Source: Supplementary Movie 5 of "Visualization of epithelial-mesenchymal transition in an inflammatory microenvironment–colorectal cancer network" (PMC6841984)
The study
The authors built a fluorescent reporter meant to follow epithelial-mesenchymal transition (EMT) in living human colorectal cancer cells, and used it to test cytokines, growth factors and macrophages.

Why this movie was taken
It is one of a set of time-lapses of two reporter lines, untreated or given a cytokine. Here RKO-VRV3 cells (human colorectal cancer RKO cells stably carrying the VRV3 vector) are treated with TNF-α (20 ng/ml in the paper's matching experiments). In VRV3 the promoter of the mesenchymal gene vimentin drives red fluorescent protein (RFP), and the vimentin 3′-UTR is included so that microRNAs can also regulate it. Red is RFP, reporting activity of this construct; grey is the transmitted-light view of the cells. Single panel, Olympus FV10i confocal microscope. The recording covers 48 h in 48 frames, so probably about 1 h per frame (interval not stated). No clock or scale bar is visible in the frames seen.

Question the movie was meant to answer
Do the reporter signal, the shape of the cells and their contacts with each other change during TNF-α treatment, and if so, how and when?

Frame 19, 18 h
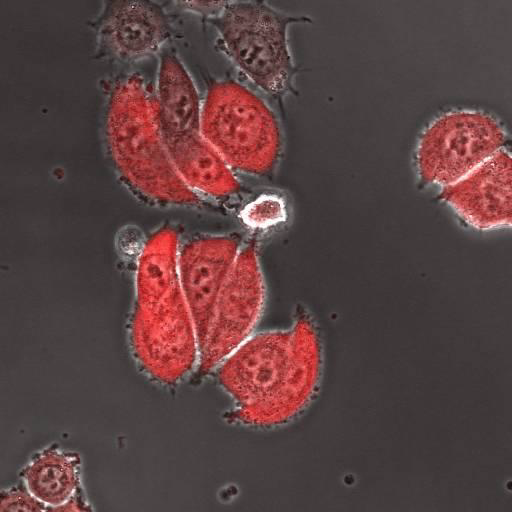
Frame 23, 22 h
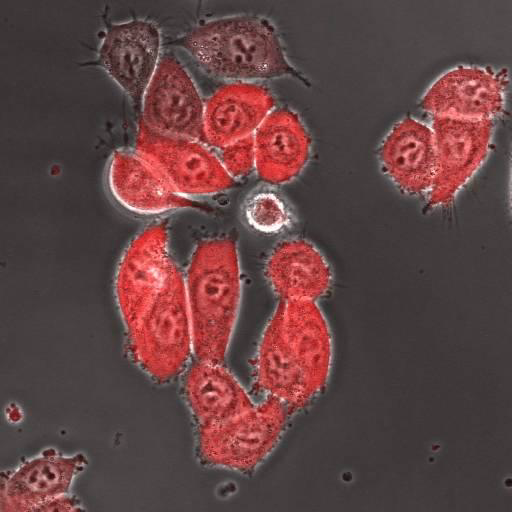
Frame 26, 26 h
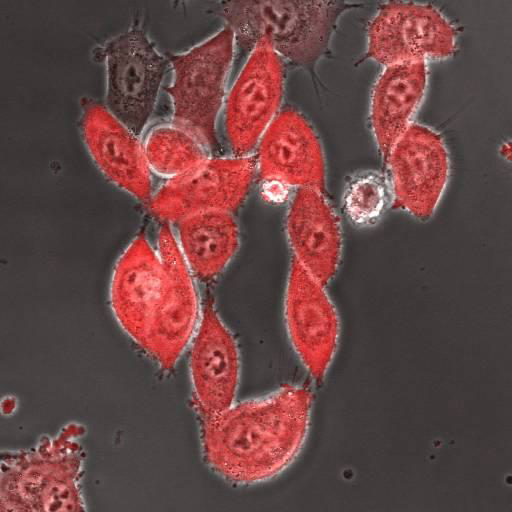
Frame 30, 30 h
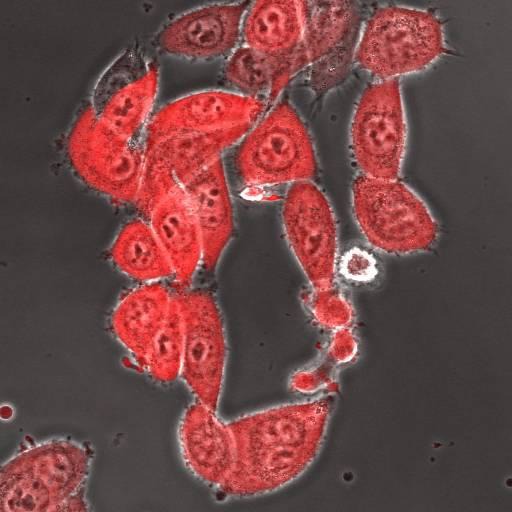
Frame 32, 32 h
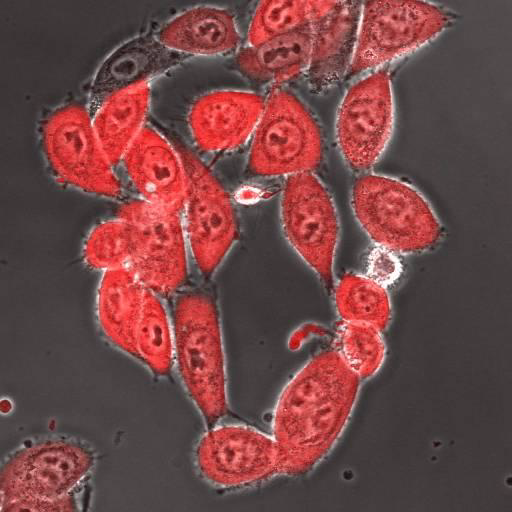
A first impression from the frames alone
One cell loses its vimentin-reporter protein without a visible division while its probable sister gains it. Seen: the dim spread cell rounds at 16 h and two equally dim spiky cells stand in its place at 17 h. One then nearly doubles its RFP by 22 h. The other fades while bright neighbours hold or gain RFP, and it probably becomes the nearly RFP-negative cell that emerges at 42 h. No division of the fading cell was seen. Known: many RFPs are stable for a day or more, so stopping synthesis alone should lower the signal mainly through growth and division. Inference: loss without division needs protein turnover, thinning, leakage or wrong lineage tracking, on top of low synthesis. A silenced construct or high vimentin-targeting microRNA would explain low synthesis. Such a cell is a within-field exception to the TNF-α-associated rise. Identity through the 33-41 h overlap is the weak point.

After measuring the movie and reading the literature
Dim cell fades while its sister brightens
In one pair of equally dim sister cancer cells under TNF-α, one doubled its red vimentin-reporter signal while the other later dropped to background without a visible division; three other pairs stayed matched, and because dead debris fades too, bleaching plus too little new protein may explain much of the loss.

What cannot be tested comes first: these are compressed merged frames, without raw intensities, a second fluorophore or an RFP half-life. The cause of the fading is therefore inferred, and it rests on one cell.

A dim cell rounds at frame 17 and is replaced at frame 18 by two equally dim cells, 17.2 and 16.7 units above background. By frame 24 the right one reaches 30.6 and the left 14.5, a 2.1-fold gap. I checked whether sisters usually part like this. Three other apparent sister pairs in the same movie stayed within 1.19-fold, though only one was followed longer than seven hours. So divergence is 1 of 4 pairs, larger than measurement scatter, and may be uncommon.

The left cell is almost flat until frame 27, contrary to the early fade described. It then slides beside and beneath a bright neighbour. An edge of it can be seen in every frame from 28 to 41, with its nucleus exposed at 32-34. At 42 a compact grey cell appears at the crescent's lower end, then spreads and moves. Signal falls from 14.7 at frame 27 to 9.6 at 32, 1.1 at 43 and 0.3 at 45; empty background reads about 0. No division is seen. The 41-42 link is an inference.

Bleaching was missing from the first account. Two debris specks, in Movies 4 and 6, fade with half-lives of 12-18 h although they cannot divide or make protein. These rates predict 10-11 at frame 34, near the 9.5 measured. A cell making little RFP would thus fade while cells making more keep rising.

Three measurements go against bleaching as the whole story. The same rates predict 6-8 at frame 43, not 1. A red blob in Movie 5 lost only about 10-15% in eleven hours. And debris can leak, so its rate is an upper limit. Turnover, leakage or display clipping must add to the late drop, and these cannot be separated. Blots in the paper show RKO RFP still present 72 h after TNF-α removal, which argues against fast turnover in general.

One cell under IL-1β falls from 80 to 29 in ten hours, shrinking but not reaching background: a partial repeat.

The paper reports population change, and I found no such cell in the parts read. The nearest opened work shows dim and bright vimentin-reporter cells converging; silent promoter spells are known. What remains is one well-followed lineage, a new case of known reporter variation. Silencing and microRNA are untested.

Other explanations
(a) Active turnover or leakage as the main cause of the late drop: about 25%. For: f34-f43 loss exceeds both bleaching estimates; the cell retracts at f41-f42; the Movie 6 cell declines as it shrinks. Against: the grey cell respreads and moves; display clipping unknown.
(b) Wrong cell: about 10%; gap only at f41-f42.
(c) Hidden division: about 5%; one halving cannot give a 14-fold drop.
(d) Thinning alone: about 5%; the compact f42-f43 cell should read brighter.
Rejected: global gain, focus or lamp change, since background is constant and the field rises from net 15 to about 60; imaging error between sisters, since three other pairs match.
Causes of low synthesis, untestable here: promoter bursts, silencing, microRNA, TNF-α non-response. Near-negative Movie 6 cells brighten, so a dim start does not imply permanent silencing.

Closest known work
Nearest opened: PMC6953058 (passages): vimentin-mCardinal knock-in lung cancer cells, sorted dim and bright about threefold apart, converge to under twofold in 48 h. Same: reversible reporter variation within a line. Left as new: direct view of one sister pair diverging under TNF-α and one cell reaching background.
PMC4547851 (opened, passages): bursts and silent intervals of mammalian promoters; supports spells of low synthesis, but short-lived luciferase.
PMC6841984 (source, opened): population rise and reversal only.
Abstract only: PMC3055792 (Katushka less lasting than GFP in muscle), PMC7871415 (bleaching in time-lapse), PMC5559607 (bacterial sisters diverge).
Only a limited search was made; absence in print is not shown.

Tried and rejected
Global gain or focus change; thinning alone; bleed from neighbours. Early whole-cell integrals are cut by the frame edge and the f20 mask merged cells. The first background-patch test hit cells and was replaced by 68-73 empty patches per frame. Movie 5 debris moves, leaves the field or is near noise, so the in-movie bleaching rate stays uncertain.

